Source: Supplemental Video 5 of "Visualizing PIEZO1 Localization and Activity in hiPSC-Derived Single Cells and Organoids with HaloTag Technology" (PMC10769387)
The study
The authors use CRISPR to fuse a HaloTag to both endogenous copies of PIEZO1, a mechanically activated ion channel, in human induced pluripotent stem cells (WTC-11), then differentiate these into several cell types and image the channel with fluorescent HaloTag ligands.

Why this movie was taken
It illustrates the tracking method. A small region of a live endothelial cell is imaged by TIRF microscopy, which shows only the layer next to the coverslip. Grey spots are PIEZO1-HaloTag puncta, labelled with a HaloTag ligand (from the text, most likely JF646, which does not report calcium). Coloured dots mark puncta positions found by software, and coloured lines are their linked paths; the colours appear only to tell tracks apart. Not every grey spot carries a dot. Single panel, no treatment stated, 10 frames per second for 10 s, clock at top left. The scale bar is printed as 2 nm, but the pixel size given (about 0.108 µm) indicates 2 µm.

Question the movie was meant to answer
How do individual PIEZO1 puncta behave over time at the cell surface?

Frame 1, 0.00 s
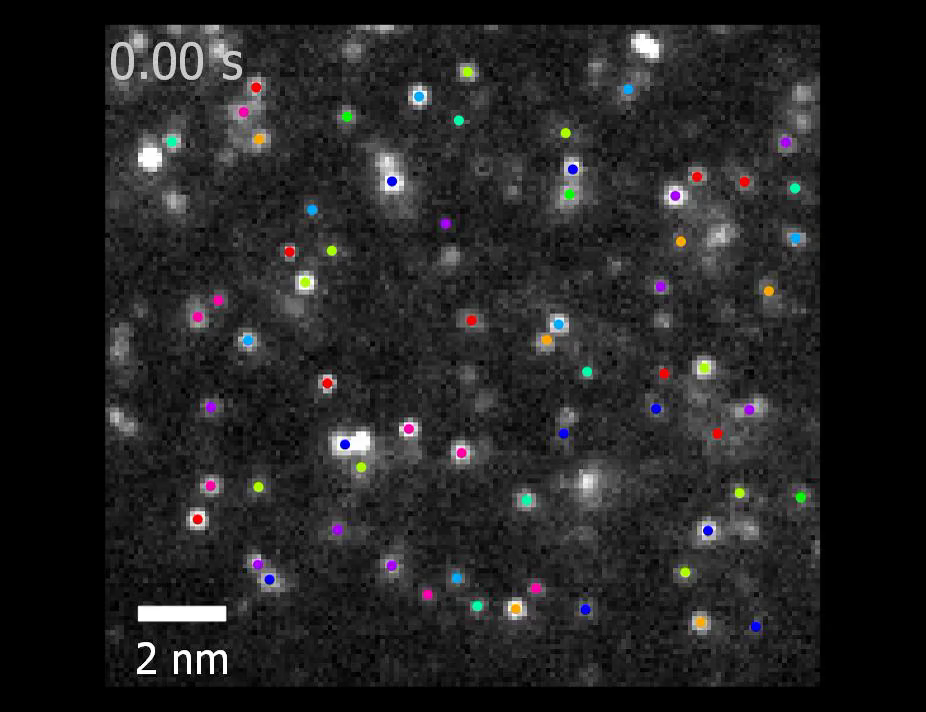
The basal membrane of a living endothelial cell holds PIEZO1 as scattered, separate puncta, with no continuous sheet and no single large cluster. PIEZO1 is a trimeric cation channel whose curved blades bend the surrounding bilayer. From other work, rising membrane tension flattens the trimer and opens its pore, letting in calcium, which endothelial cells use to sense flow and stretch. Since the HaloTag sits on both endogenous PIEZO1 copies, the puncta reflect native expression. The dye most likely reports where the channel is, not whether it is open.

In this patch, roughly 16 by 15 µm, software has marked 66 puncta, or around 0.27 per square micrometre, a minimum because some spots carry no mark. Puncta differ widely in intensity: many are faint and diffraction-limited, while a few are intense and elongated or doubled, probably several channels close together. Broader hazy patches may be channels in vesicles or membrane slightly farther from the coverslip, where TIRF light is weaker.

The ten seconds ahead test whether the puncta diffuse freely, stay confined or are held in place, which matters because mobility influences where a channel can meet local force. A single frame cannot yet show which puncta move.

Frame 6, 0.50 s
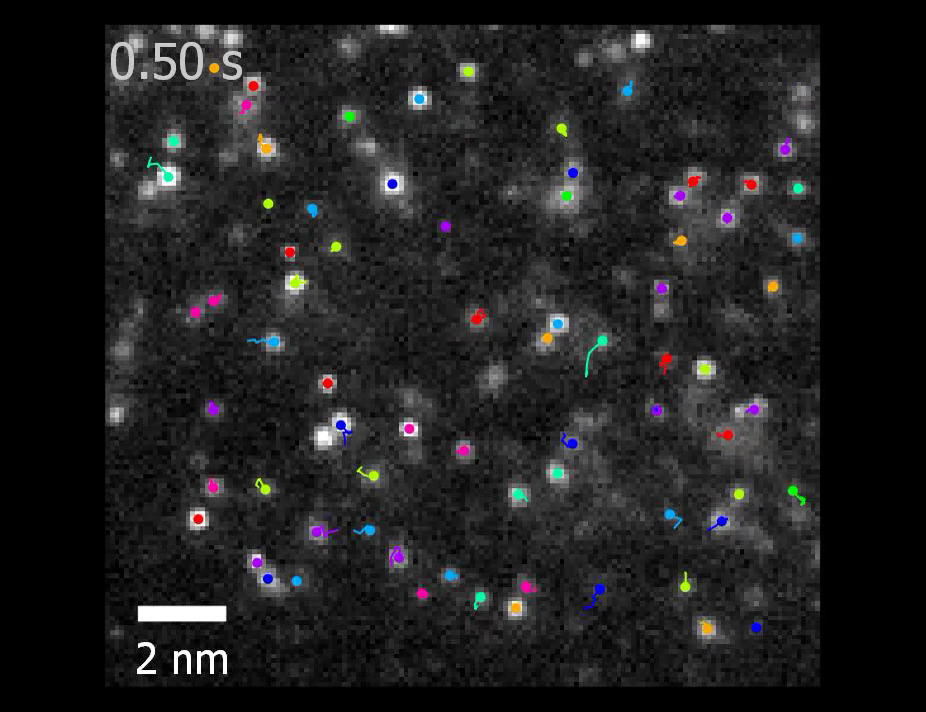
PIEZO1 puncta already differ in mobility within half a second, so they are neither all anchored nor all freely diffusing. Several compact, intense puncta hold position to within about 0.05 µm, while two move roughly 0.6–0.8 µm, one along a nearly straight path. Because the fixed puncta sit among the movers, whole-cell drift cannot explain the difference.

The stationary puncta are probably restrained by cortical actin, adhesions or a membrane domain, though none of these is labelled. The long excursions could be diffusion in the membrane (roughly 0.2–0.3 µm²/s if so) or motor-driven vesicles just beneath it; five steps cannot separate these. Intensity does not predict mobility, since a very intense punctum also travels about 0.6 µm.

The intense doublet shifts and resolves into two puncta about 0.5 µm apart, so it was not one tight cluster; its track may have switched partners. Marks that appear or vanish elsewhere may simply reflect detection limits.

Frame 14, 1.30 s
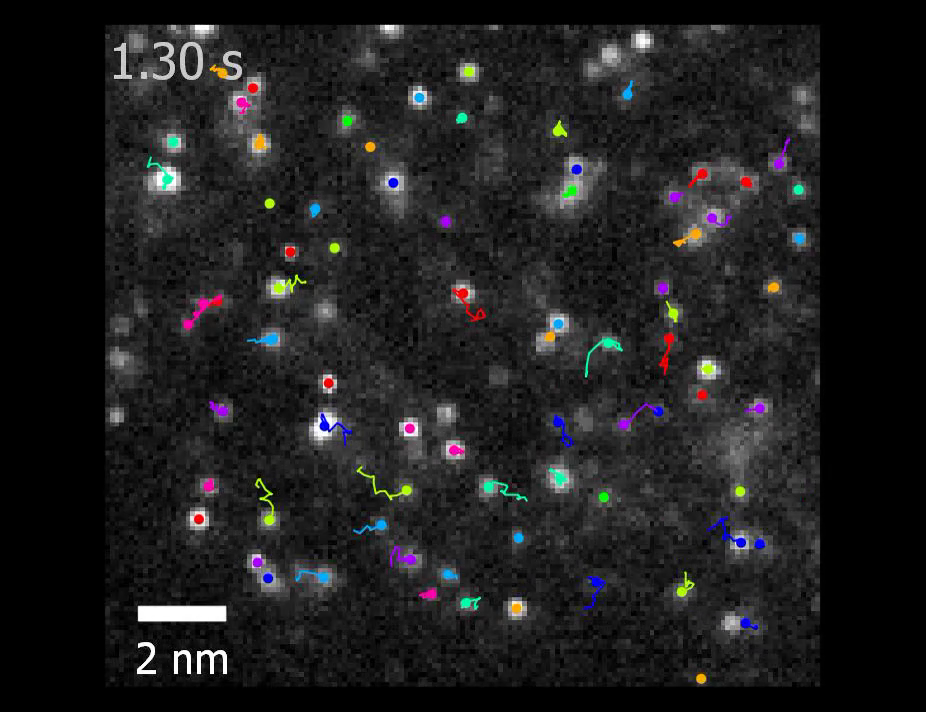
The two PIEZO1 populations persist: several compact puncta stay within about 0.05 µm of their positions at 0.5 s, while others keep roaming. One dim punctum moves a further 0.8 µm, for about 1.2 µm net since the start, with repeated turns. The punctum that earlier ran almost straight now curves, overshoots and doubles back, which weakens the motor-driven vesicle reading and favours diffusion in the membrane, though this is one track.

Mobility also seems to change within a track. Two intense puncta that shifted about 0.5–0.6 µm in the first half second now only jitter over a few tenths of a micrometre. Transient trapping by cortical actin or a lipid domain is a plausible guess, but chance pauses or a linking switch could look the same.

The two puncta of the former doublet converge again into one intense spot by about 1 s. This shows proximity below the optical limit, not channel binding, since they had separated moments before.

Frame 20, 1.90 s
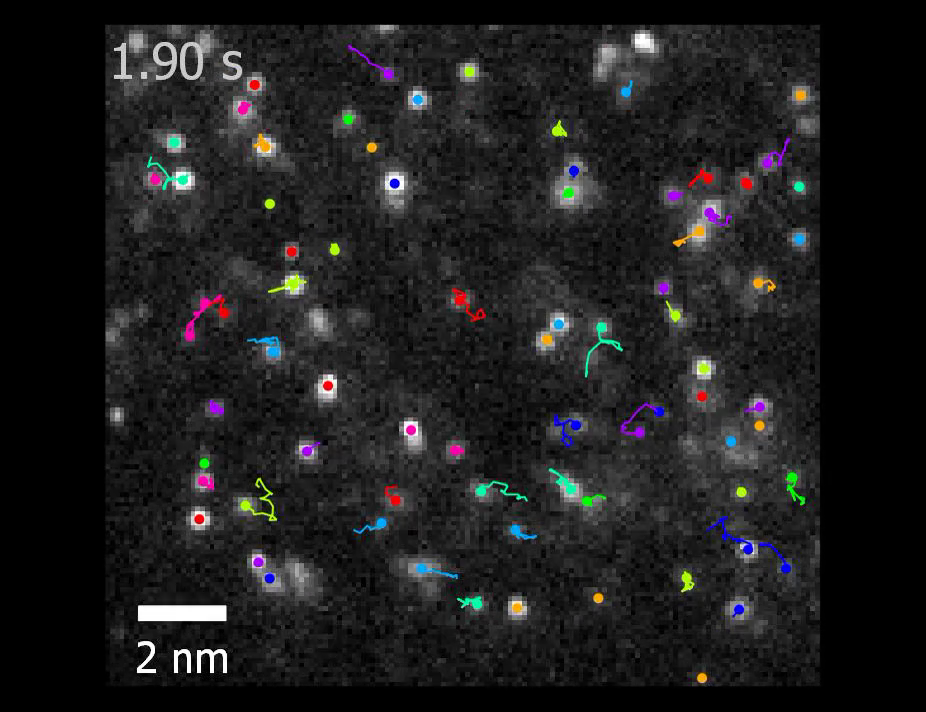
PIEZO1 puncta keep separating and meeting, so an intense spot is often a brief overlap of independent particles. The former doublet parts again at 1.4 s. Its brighter partner moves about 0.9 µm in roughly 0.4 s and merges optically with a compact, stationary punctum, whose spot becomes nearly twice as intense by 1.9 s. The dimmer partner remains visible and drifts away under a new track, more than 1 µm from the merged spot, so the end of the old track marks a linking failure and not loss of the channel. With partners this far apart, a stable bond between them is very unlikely.

A second overlapping pair, elsewhere in the patch, also separates from 1.5 s, to about 0.6 µm. The jitter reported for its intense member may therefore partly reflect overlap.

Meanwhile, several compact puncta still hold position. One dim punctum barely moves until 1.6 s, then shifts about 0.3 µm, as expected if restraint can be released, though ordinary diffusion could also produce this. Whether the newly merged pair is truly captured depends on how long it stays together.

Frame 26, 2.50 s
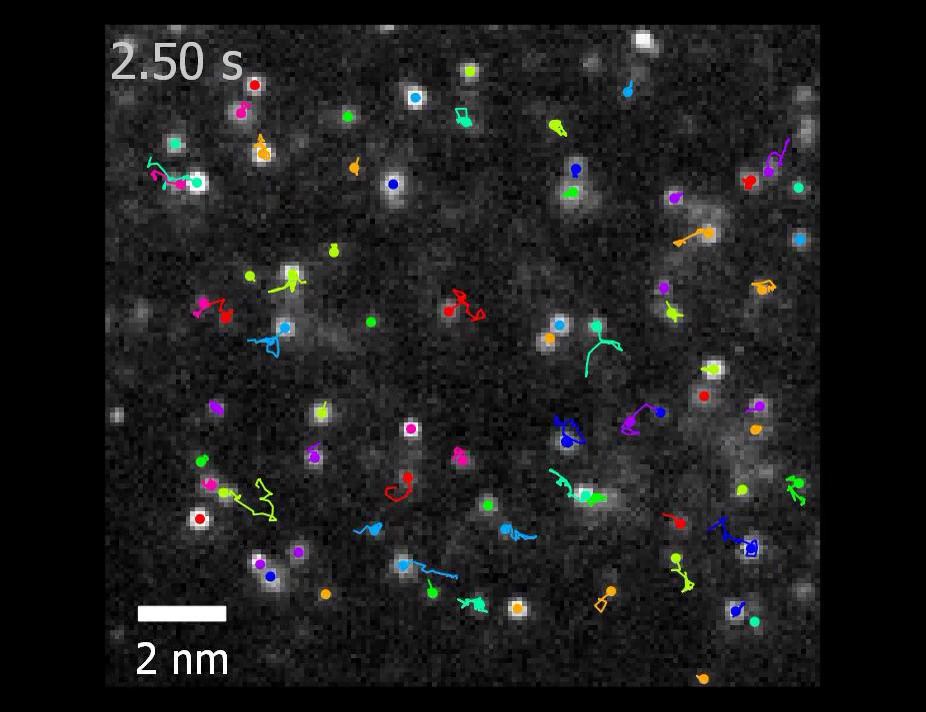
The meeting between a mobile and a stationary PIEZO1 punctum ends after about 0.7 s, so the visitor paused there without being captured for good. The merged spot stays put and intense through 2.3 s, stretches into two at 2.4 s, and by 2.5 s a mobile punctum sits about 0.6 µm away under a new track, probably the partner that arrived at 1.7 s. At 2.5 s the stationary site itself is dark. Its channel may have bleached, blinked, left the TIRF layer or moved off with the visitor; one dark frame cannot decide, and nothing here marks endocytosis.

Other intense puncta still hold position, so a cell-wide jolt is unlikely. Nearby mobile puncta shift about 0.5–0.6 µm over the same interval, and the doublet's dimmer partner wanders locally, up to about 1.8 µm from the merged spot.

In the second pair that parted at 1.5 s, spacing widens to about 1 µm and then falls to 0.4 µm in one frame, with both partners displaced the same way overall. Repeated approaches could reflect a shared confining domain or a loose tether, but chance encounters or a linking switch remain possible.

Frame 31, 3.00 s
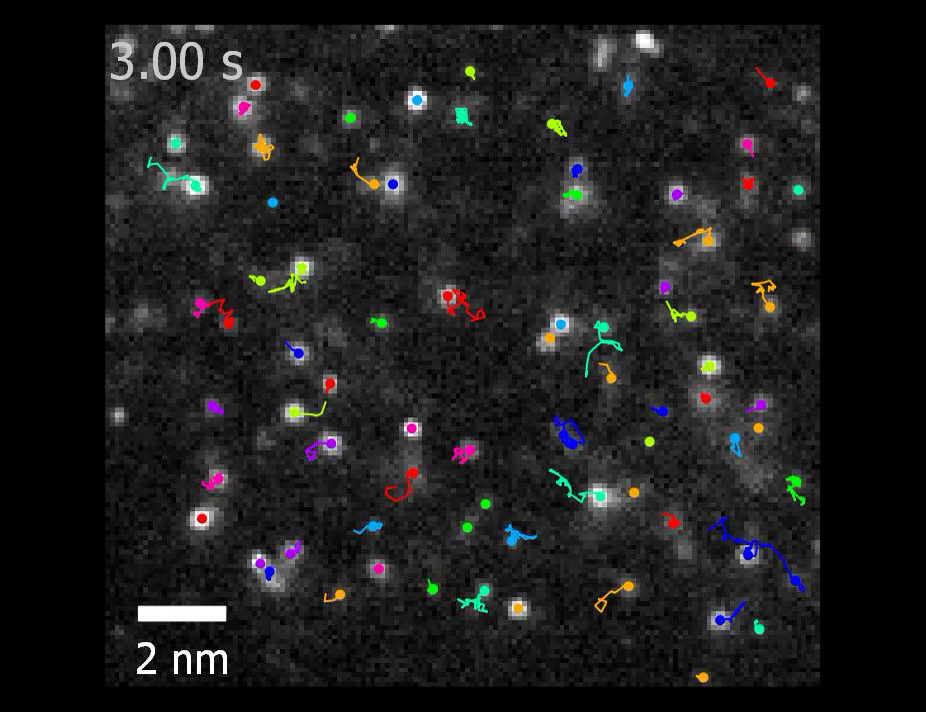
Restraint of a PIEZO1 punctum outlasts a visit by another. The stationary punctum whose site went dark at 2.5 s reappears at 2.6–2.7 s within about 0.05 µm of its old position, at roughly three-quarters of its intensity before the visit, and stays fixed. The simplest reading is dye blinking, with some dye lost, at a channel that never left; a brief axial excursion is possible, but arrival of a new channel at exactly the same spot is less likely.

The departed visitor meanwhile takes several small steps the same way, covering about 0.6 µm, while a neighbour drifts the opposite way, arguing against bulk membrane flow. Directed transport remains possible, but five steps cannot exclude diffusion.

Another encounter also ends without capture. A mobile punctum reaches a compact, stationary one at 2.6 s, and the two overlap as an elongated spot at 2.7 s. They separate to about 0.9 µm by 3.0 s, with one still at the original site, although identities could have been exchanged while overlapping.

Elsewhere a punctum pauses until 2.8 s, then moves roughly 0.6 µm in 0.2 s. Its old track ends and a new one starts, probably a linking failure rather than channel loss.

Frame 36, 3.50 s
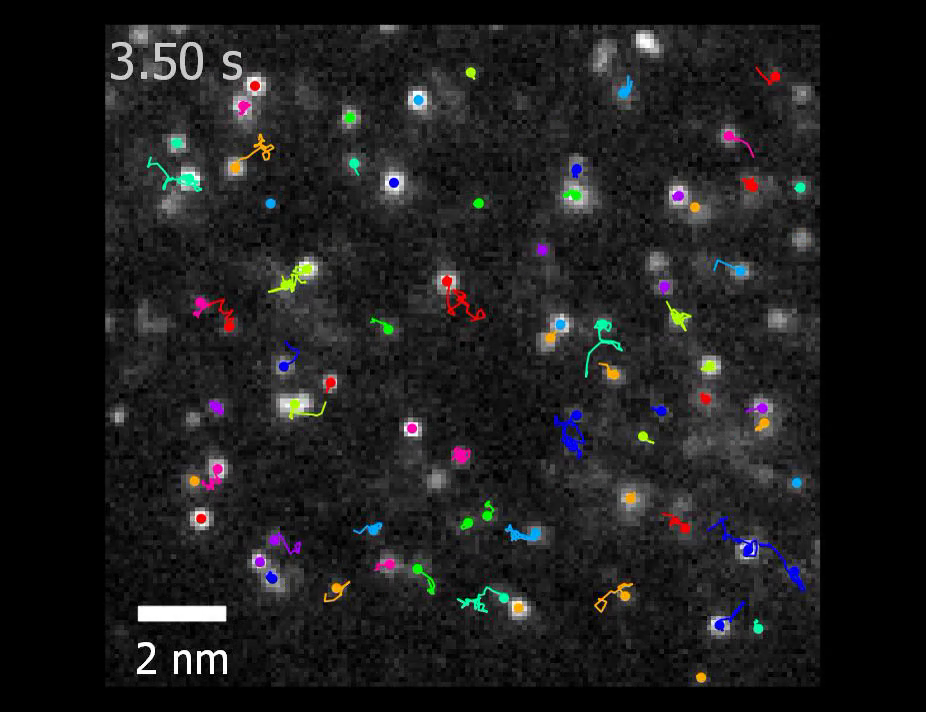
PIEZO1 puncta keep switching between local wandering and net travel. One punctum that had wandered within a few tenths of a micrometre moves about 0.8 µm away in small, similarly directed steps, most of it by 3.4 s. Escape from a loosely confining membrane zone fits, but so do a directed run or chance. Several intense puncta stay fixed throughout, so restraint still varies over short distances.

Encounters also continue. Two puncta about 1.1 µm apart at 3.0 s draw together, are adjacent at 3.4 s, and form one elongated, intense spot at 3.5 s. They are probably the two partners of the original doublet, which had been up to about 1.8 µm apart, so this is a reunion of independent particles. Confinement to one region of membrane would favour it, though chance could suffice. The approaching punctum's track ends, although its signal probably persists in the merged spot, so this is close proximity, not demonstrated clustering or loss.

Elsewhere, an intense punctum shifts roughly 0.6–0.7 µm toward a dim neighbour and comes to lie under that neighbour's mark, while its own track stops. Such identity swaps would make some mobile channels look shorter-lived and less mobile than they are.

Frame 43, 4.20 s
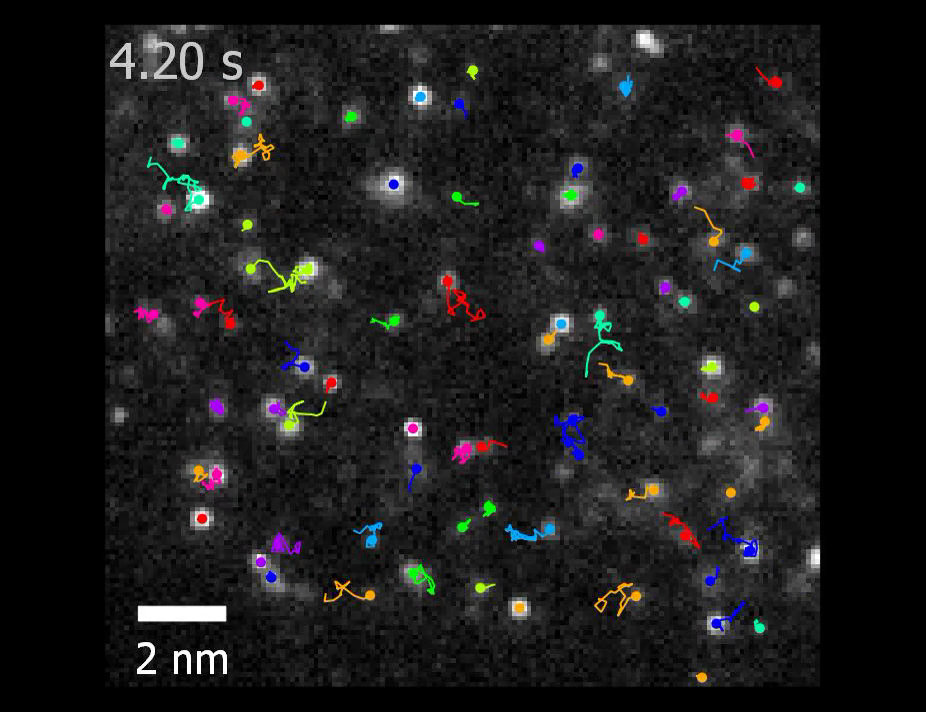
PIEZO1 puncta continue to meet without lasting fusion. The two that merged optically at 3.5 s are separable within 0.1 s, overlap again around 4.0 s, and by 4.2 s lie about 0.5 µm apart in a new relative orientation. Staying close for 0.7 s suggests a shared confining domain or loose tether, though slow diffusion could do the same; a rigid cluster is unlikely.

A mobile punctum also approaches an intense, fixed one from about 1 µm. At 4.2 s its track ends as the fixed spot widens on the side it approached, so overlap explains the ending better than channel loss. The fixed partner barely moves, consistent with firm restraint. In contrast, a dim punctum beside another intense one departs by about 0.9 µm while its neighbour stays.

Another intense punctum fades without moving, while an adjacent dim one travels about 0.9 µm away. Bleaching of several dyes, axial movement or undetected channel departure could explain the fading.

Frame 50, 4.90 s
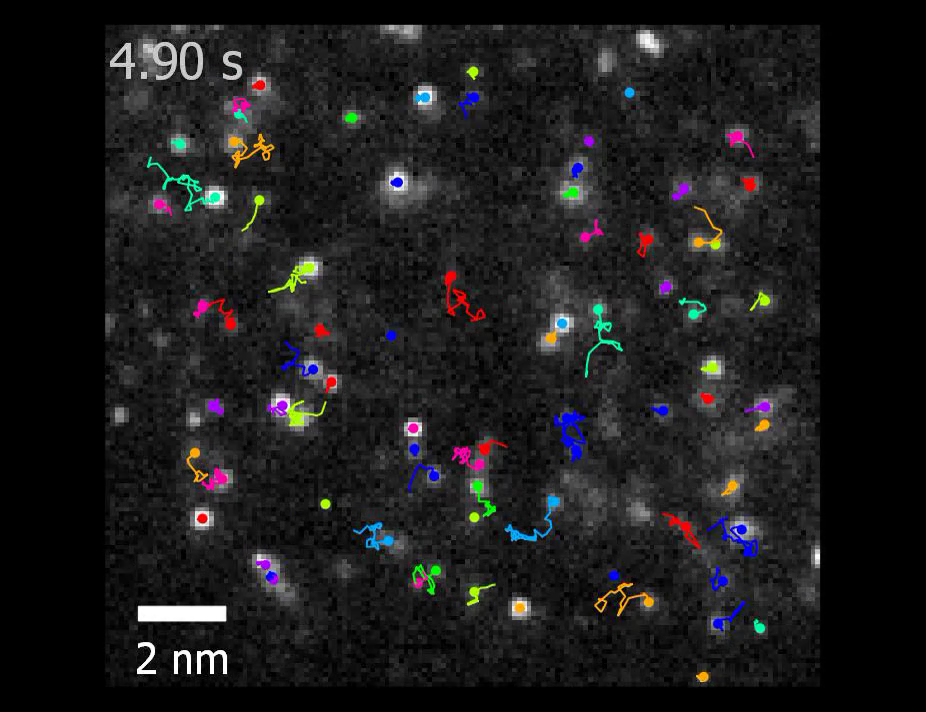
PIEZO1 puncta show again that meeting does not mean capture, and this interval revises one earlier reading. The mobile punctum whose track seemed to end against an intense, fixed neighbour at 4.2 s is picked up again at 4.3 s under a track with its history intact, about 0.7 µm away. It stays near that distance until 4.7 s, so the gap was a missed detection, not loss or capture.

Restraint still varies between neighbours. Several compact, intense puncta remain fixed, while one that had wandered locally travels about 0.6 µm, mostly between 4.3 and 4.7 s. Elsewhere, two dimmer puncta approach each other from about 1.4 to 0.5 µm, both moving; chance diffusion could explain this.

One close, intense pair drifts apart to roughly 0.8 µm, then returns to about 0.5 µm, consistent with a shared confining domain but not a rigid cluster.

Another punctum loses its track after 4.4 s, yet a hazier, unmarked spot lies about 0.5 µm away, possibly the same particle moving deeper.

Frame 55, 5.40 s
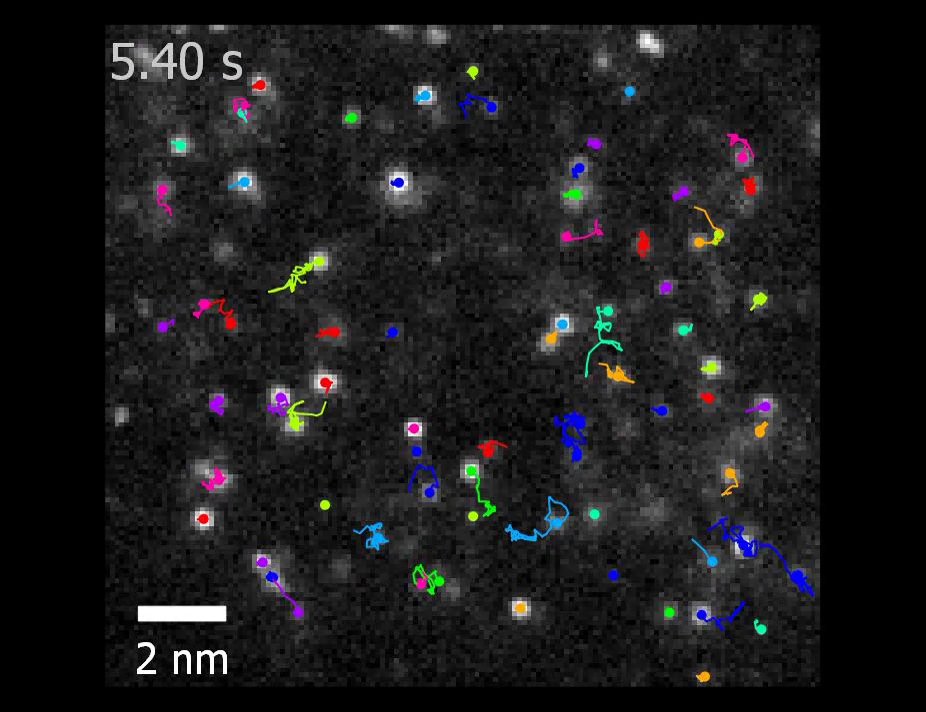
Close encounters between PIEZO1 puncta end differently here, so proximity still does not predict binding. Two intense neighbours about 0.5 µm apart at 4.9 s blend into one elongated spot at 5.1 s, then separate again to about 0.65 µm by 5.4 s. Nearby, another pair starting about 0.5 µm apart becomes one more intense spot at 5.3 s. One of its tracks stops there, so overlap is more likely than channel loss, but two frames cannot show capture.

One punctum leaves an elongated group, moving about 1 µm along that group's long axis while its two companions barely shift. Most of the move is complete by 5.3 s. The straight path could mean a vesicle on a cytoskeletal track or diffusion along a narrow membrane feature; neither is labelled.

Another intense punctum jumps about 0.4 µm in one frame under a new track, then slows, probably a linking failure. Several compact puncta remain fixed.

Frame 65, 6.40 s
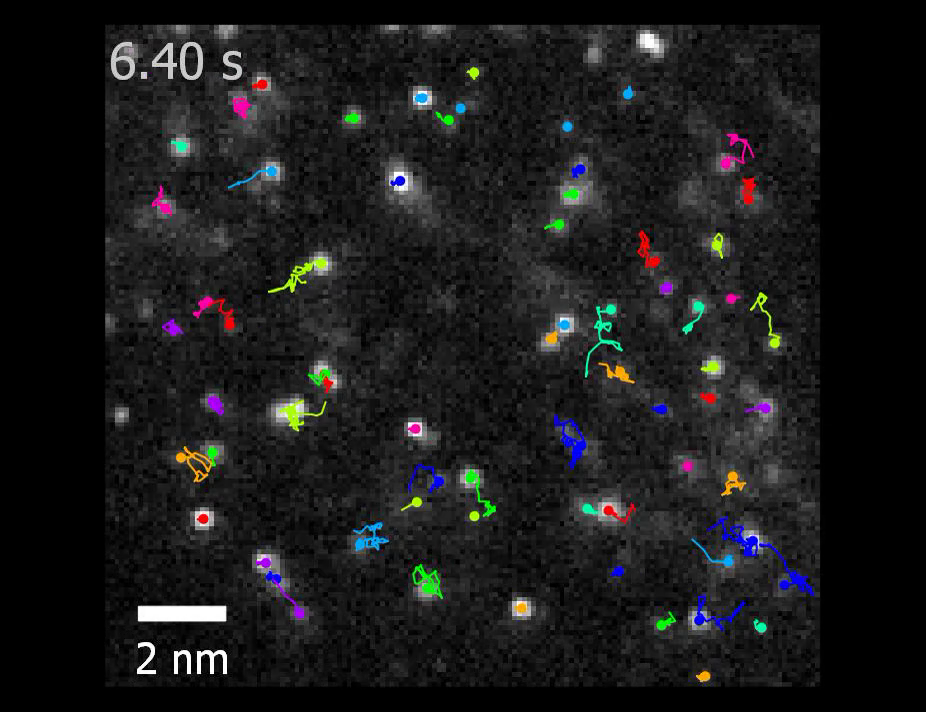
PIEZO1 puncta continue to pass between travel and restraint. One intense punctum covers about 0.65 µm by 5.7 s, then barely moves through 6.4 s. Abrupt arrest suggests capture by a local anchor, probably cortical or adhesive, though a chance pause remains possible.

The pair separated by 0.65 µm at 5.4 s merges into one very intense spot by 5.6 s, then elongates along a new axis from 6.1 s. Repeated reunions strengthen the case for a shared confining domain or loose tether over a rigid cluster. An adjacent spot, probably the pair that merged at 5.3 s, resolves into two by 6.1 s, so that overlap was not lasting capture.

Elsewhere, a hazy punctum approaches a nearly fixed neighbour from about 0.9 to 0.4 µm between 5.9 and 6.1 s and becomes compact and intense. Slowing, a vesicle nearing the membrane, or overlap with another channel could explain this. Two other puncta drift about 1.05 and 0.6 µm in roughly opposite directions, arguing against bulk membrane flow.

